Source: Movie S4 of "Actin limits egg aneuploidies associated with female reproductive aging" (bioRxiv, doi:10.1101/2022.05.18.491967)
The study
The authors examine how the actin cytoskeleton, spindle microtubules and the cohesin subunit Rec8, part of the complex that links sister chromatids, relate to chromatid behaviour in eggs of young and aged mice.

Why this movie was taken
It illustrates the measurement method used for live imaging. A metaphase II-arrested egg from a young mouse, expressing TRIM21, was injected with a low dose of Rec8 antibody so that Rec8 is only partially degraded (TRIM-Away). No cytoskeletal drug is mentioned for this egg. Chromosomes were labelled with H2B-mRFP and imaged by confocal microscopy (1.5 µm sections). The movie shows not the raw fluorescence but a 3D isosurface reconstruction of the chromatids made in Imaris (magenta), in one panel; the spindle and cell outline are not shown. The grid frame around it appears to be the software's display frame. 37 frames, 5 min apart, printed clock 0 to 180 min. Scale bar 5 µm. The surfaces were used to measure the smallest cuboid volume enclosing all chromatids.

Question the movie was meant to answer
How, if at all, do the arrangement and spatial extent of the chromatids change over three hours after partial Rec8 depletion?

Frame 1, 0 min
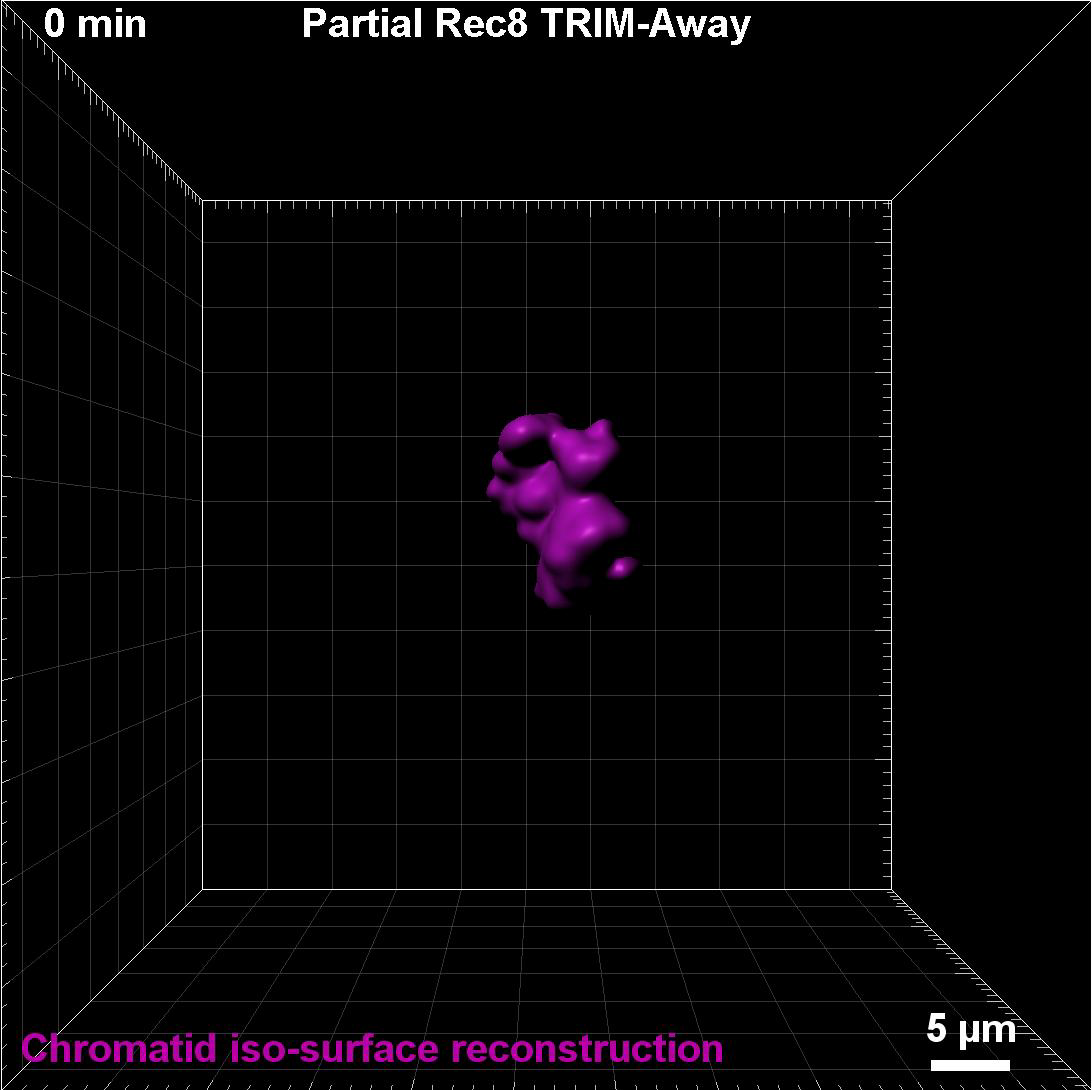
In this metaphase II-arrested mouse egg, 20 chromosomes, each a pair of sister chromatids, should sit near the spindle equator awaiting fertilisation. From other work, Rec8-cohesin survives mainly around the centromeres after meiosis I and holds sisters together against microtubules pulling their kinetochores toward opposite poles. The arrest keeps the anaphase-promoting complex in check, so separase does not cut Rec8 until the egg is activated. Here TRIM21, a ubiquitin ligase, binds the injected antibody and sends Rec8 for proteasomal destruction, bypassing that control. The low dose should weaken cohesion without abolishing it, somewhat like the cohesin loss of ageing eggs. The test is whether the remaining links, and the cytoskeletal forces acting on the chromatids, keep them together.

At the start the chromatids are gathered in one compact, lumpy mass, roughly 12 µm long, with an opening in its upper half, consistent with a crowded metaphase plate seen obliquely. The merged surface does not resolve individual sisters, so intact pairs cannot be confirmed. One small body lies just off the mass, but the fluorescence projection of the same egg (Movie S3) shows an arm joining it to the plate. It is therefore probably the tip of a protruding chromosome whose link is too faint for the surface threshold, rather than an escaped chromatid. The poles are not shown.

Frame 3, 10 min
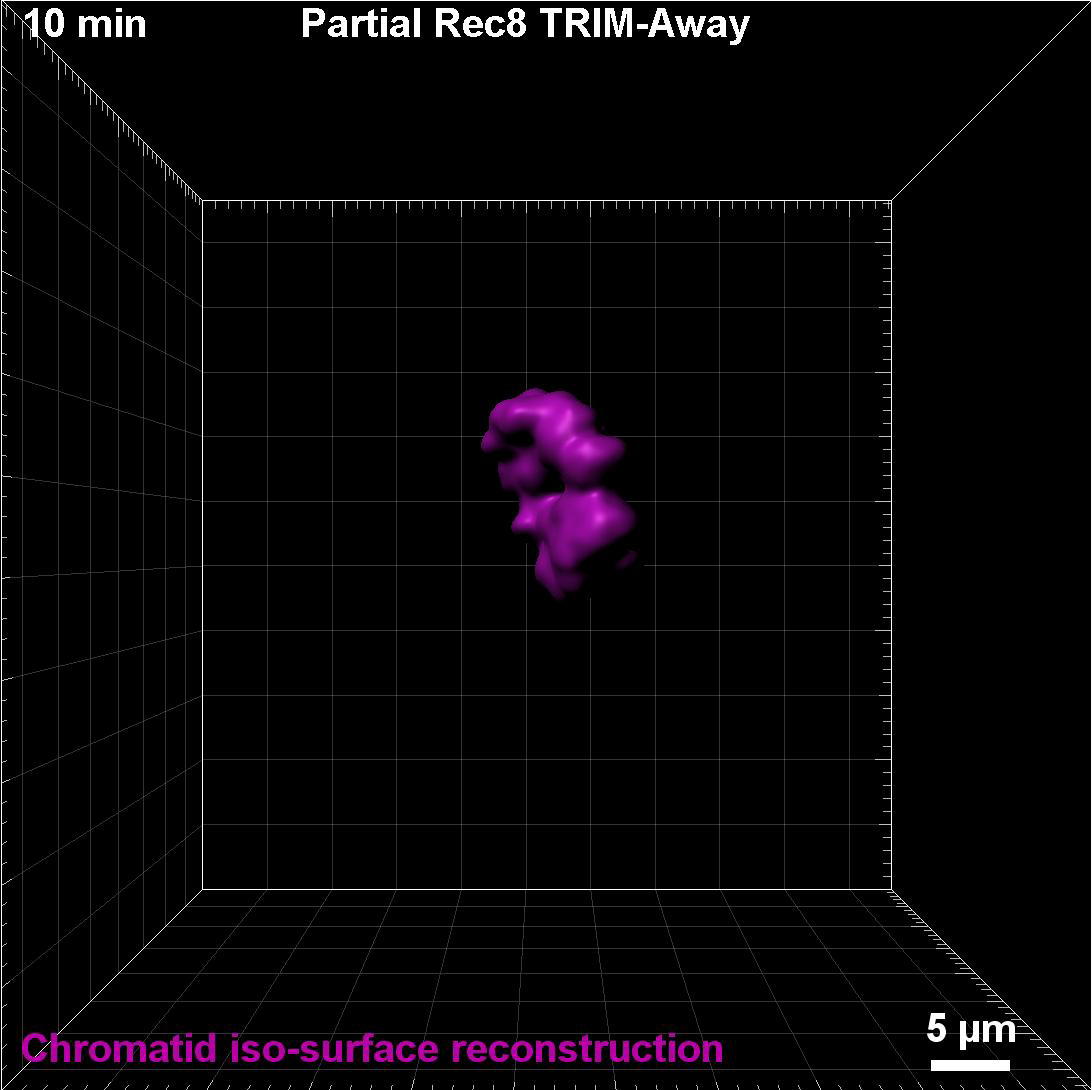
The chromatids stay together as one group, with no sign of the two-way separation that wholesale loss of cohesion would allow, so enough linkage probably remains to resist the spindle's pull. The group is rearranging, though: one end advances by about 1.5 µm while the other barely moves, stretching the mass from roughly 12 to 13 µm, and a cleft deepens across its middle until narrow bridges join the two halves.

Kinetochore microtubules tugging on weakly joined sisters could loosen the plate like this. A live metaphase II spindle also jostles and tilts intact chromosomes, and a turn of the whole plate would likewise expose gaps, so this small change does not yet show sister separation. The bridges may be touching chromosomes blurred together by the surface fit, not physical links.

The small outlying body shrinks to a faint sliver without moving away. It has probably turned, shifted in depth or dropped towards the H2B surface threshold, so it is weak evidence for an escaping chromatid.

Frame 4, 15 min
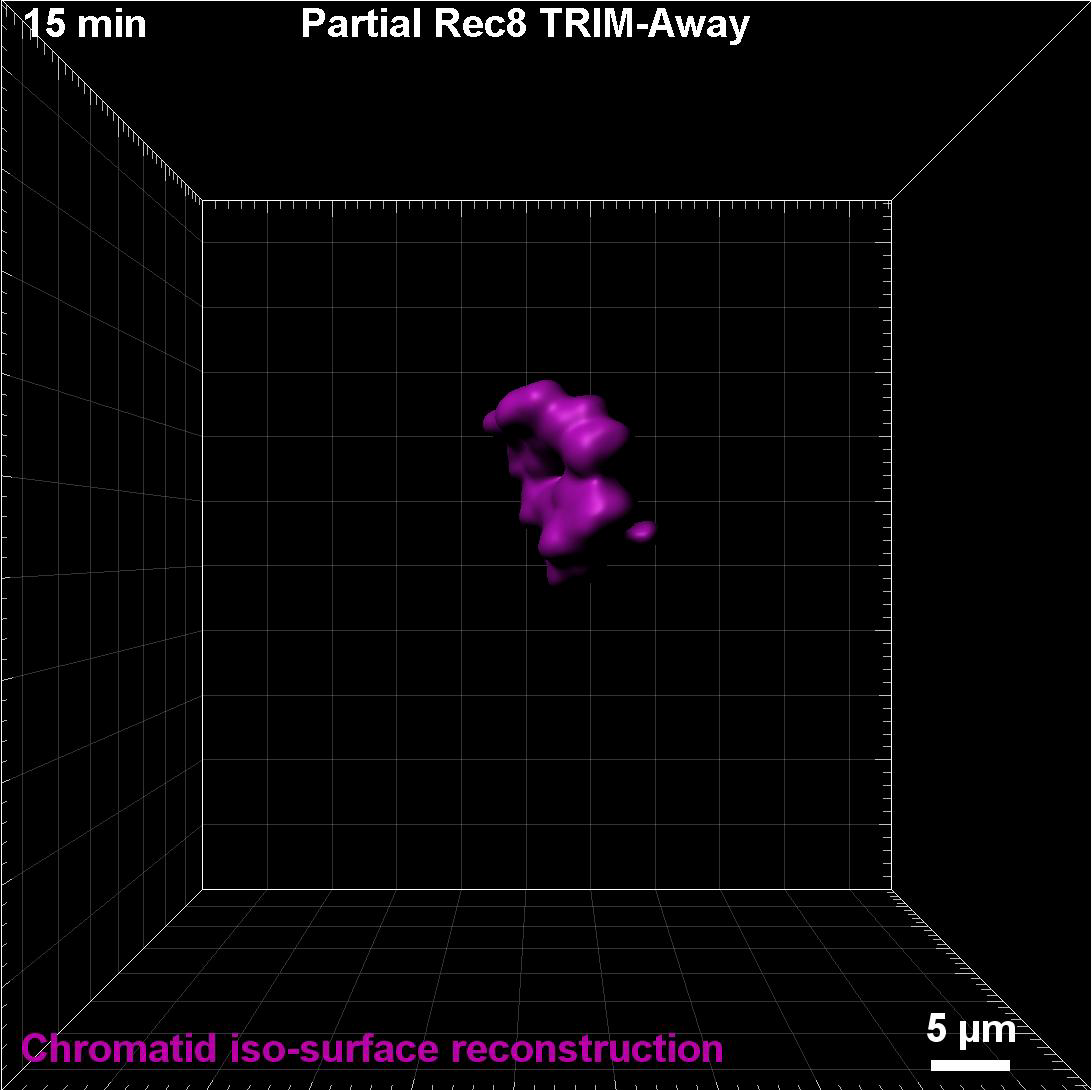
The chromatids still hold together as a group, and most of the motion is shared: both halves shift about 1 µm in the same direction while the group stays about 13 µm long. Shared movement suggests the whole spindle drifted or tilted, rather than opposing pulls separating sisters; the egg outline in the fluorescence movie of this egg (Movie S3) shows no matching shift. The cleft between the halves persists, and the thin bridge across it remains.

The small outlying body is clear again, so its fading at 10 min was not a loss of chromatin. It has moved about 2 µm, roughly 1 µm further than its neighbours, and now stands just outside the lower lobe. In the fluorescence projection it is the end of a thin arm still joined to the plate, so a protruding chromosome probably swung or stretched outward on its own kinetochore microtubules, or was turned further into view. A fragment at the lower end also looks almost detached in the surface, but the fluorescence has no gap there. Neither shows that sisters have parted.

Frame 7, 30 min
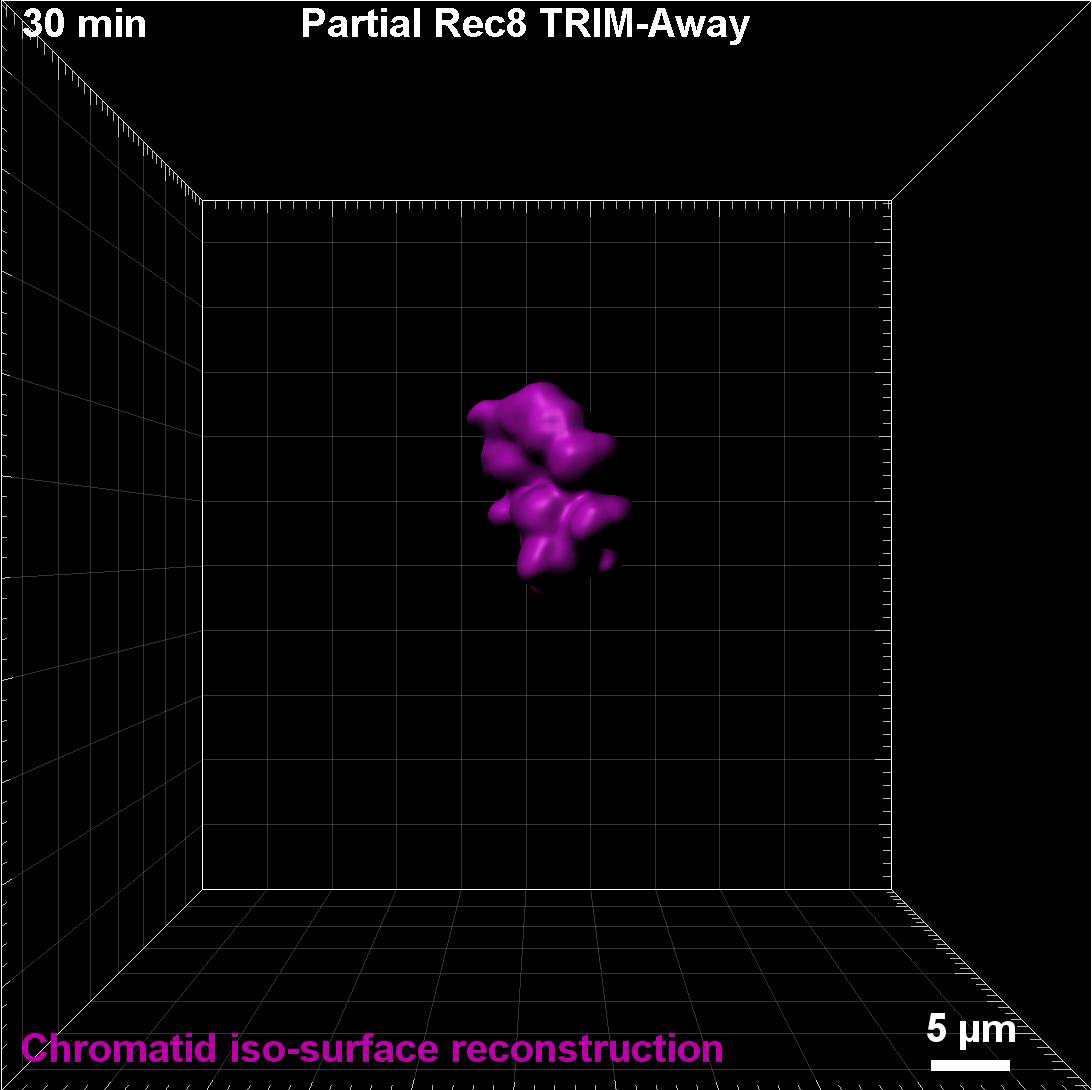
The chromatids are reorganising within a nearly constant overall span: the group stays about 13 µm long, and with the outlier included it is no wider than before. The main mass broadens only slightly, from about 9 to 10 µm. That argues against sisters being pulled steadily apart so far, and fits residual cohesin holding most of them.

The plate is becoming more lobed. Between 25 and 30 min, material along one flank parts, leaving the halves joined mainly by a central neck, and blunt projections emerge from the lower half. These could be chromosomes or arms loosening from their neighbours as cohesion weakens, but deeper parts also come into view, so the plate has probably turned about its long axis.

The outlying body shifts about 3 µm around the lower lobe, whose nearest tip barely moves, after nearly joining the deeper end fragment at 20 min. That fragment shrinks to a sliver by 30 min, probably through turning or loss below threshold. Neither shows a freed chromatid.

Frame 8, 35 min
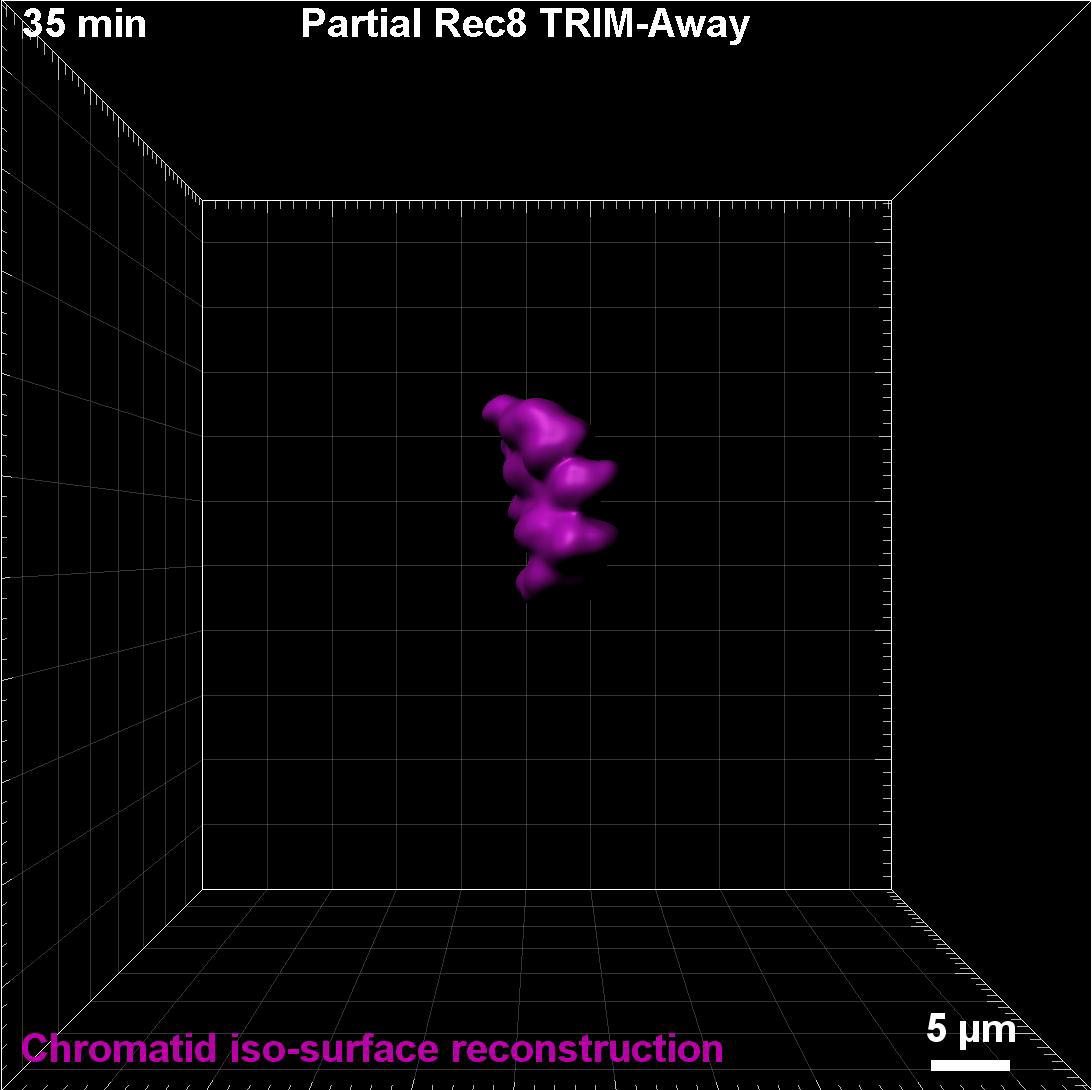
The chromatids still keep together, and the plate looks slimmer rather than more scattered: the group's overall span stays near 13 µm while its apparent width falls from about 10 to 8.5 µm as both flanks draw inward. This supports the earlier suggestion that the plate is turning about its long axis, probably with the spindle, although real compaction cannot be excluded from one viewing angle. Neither reading suggests sisters being drawn apart.

The gaps are also changing places. The neck between the halves becomes broader, while a furrow deepens within the upper half, setting a side projection apart from the cap above it. The earlier central cleft was therefore not a lasting split. Chromosomes may be shifting against one another on weakened cohesion, but turning could expose such gaps too.

The lower end now tapers into a dim, narrow-necked tail, perhaps including the fragment that faded at 30 min. The outlying body is no longer distinct; only a faint wisp beside the tail remains. The fluorescence movie of this egg (Movie S3) still has a blunt corner of chromatin there, joined to the plate, so the protruding chromosome has probably turned deeper or drawn back rather than left.

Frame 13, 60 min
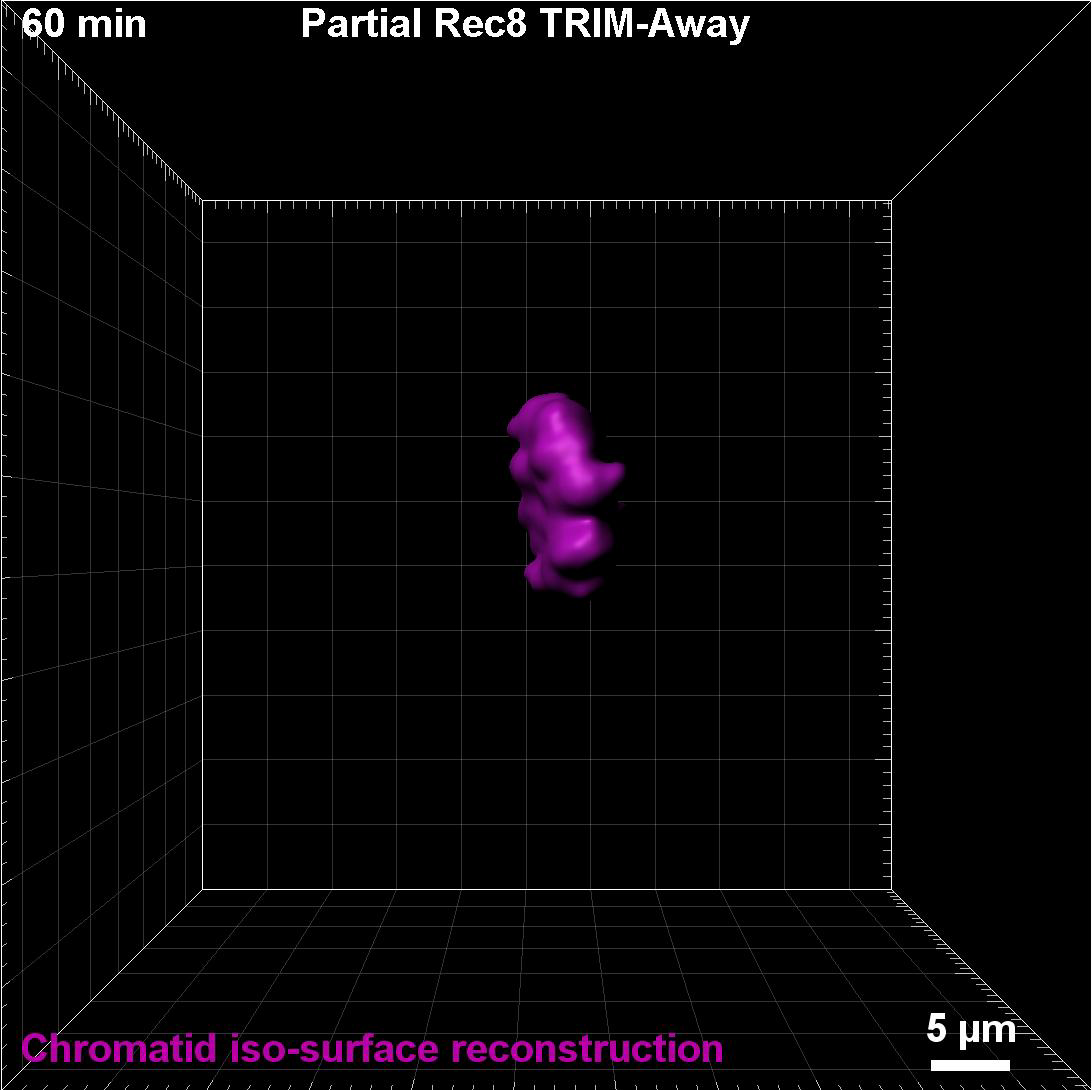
The chromatids remain one cohesive plate after an hour, so residual Rec8 is probably still holding most sisters together against the spindle's pull. The plate now seems to be seen nearly edge-on: in the fluorescence movie of this egg (Movie S3) short chromosome arms project from its two flanks. The spindle axis therefore probably runs across the plate, and release of many sisters should widen it. Its length instead stays near 13 µm and its width does not grow beyond its starting value.

The apparent width drops from about 9 to 6.5 µm between 40 and 45 min, as the blunt projection at the upper end disappears, then varies around 7 to 8 µm. A quick change confined mainly to one dimension fits a further turn of the plate, or that chromosome swinging back against its neighbours, better than gradual compaction.

The furrow within the upper half largely fills, so it too was not a lasting split. The narrow tail becomes a broader, hooked foot. A dim body reappears beside the tail at 45 min, then fades again; the fluorescence shows it as a pointed corner of the plate, probably a chromosome end hovering near the surface threshold.

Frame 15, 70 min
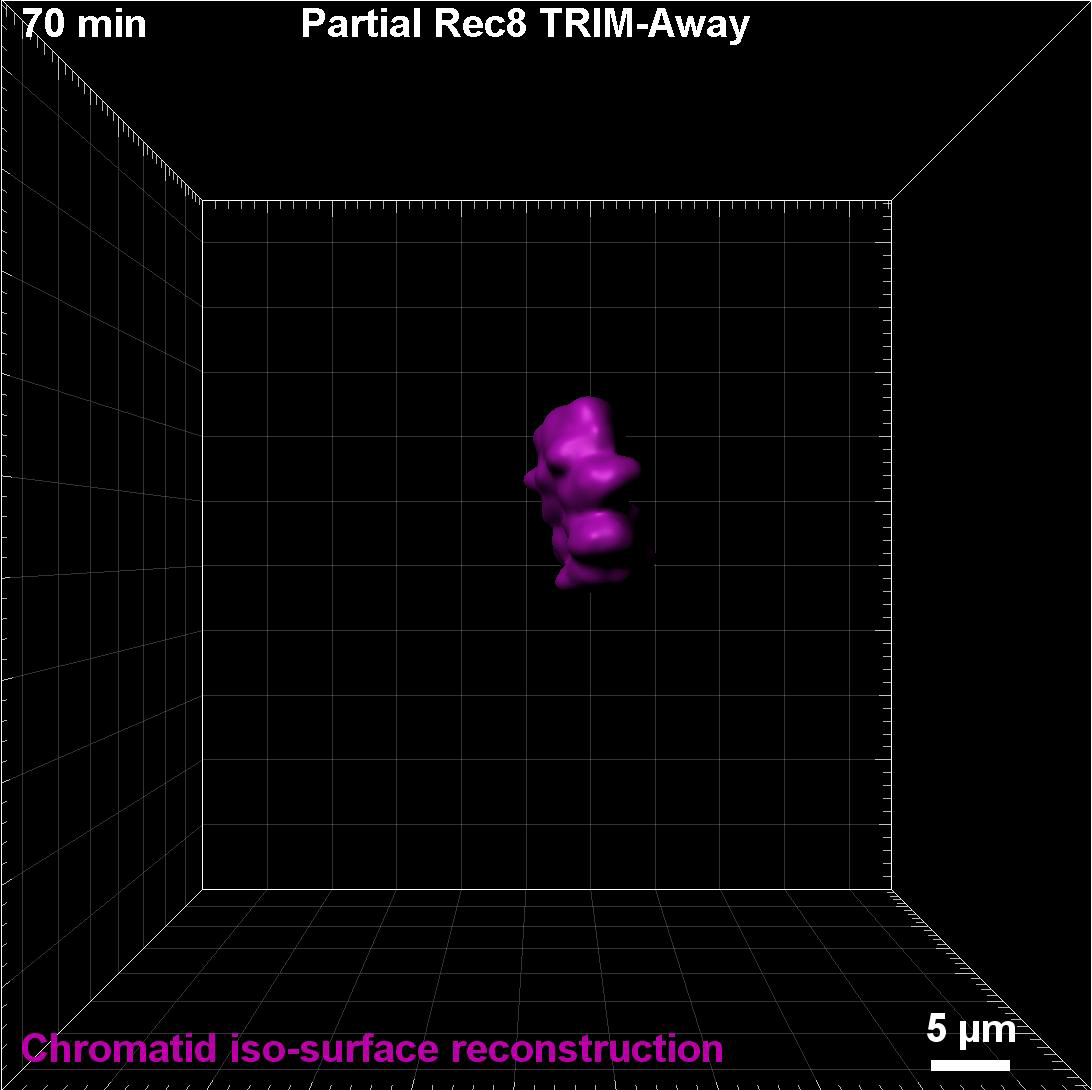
The chromatids remain one connected group with no sign of two sets being pulled apart. The group even shortens slightly, from about 13 to 12 µm by 65 min, then holds that length, while its width stays near 7 µm. Tilting of the plate in depth could produce this, as could chromosomes packing a little closer. Either way, residual Rec8 is probably still resisting the spindle's pull.

Most of the movement is shared: the whole group drifts about 1 to 1.5 µm sideways, with its side projection and lower lobe keeping their order. In the fluorescence movie of this egg (Movie S3) the egg outline hardly moves meanwhile, so the spindle is probably shifting within the cytoplasm and carrying the plate with it.

Locally, a pit deepens in the upper half, a small point emerges on the opposite flank from the side projection, and the foot flattens into a ledge under the lower lobe. Chromosomes may be shifting on weakened cohesion, but turning could reveal the same relief. A faint body beside the cleft is clearest at 65 min and dims by 70 min; it cannot be linked to the earlier outlier.

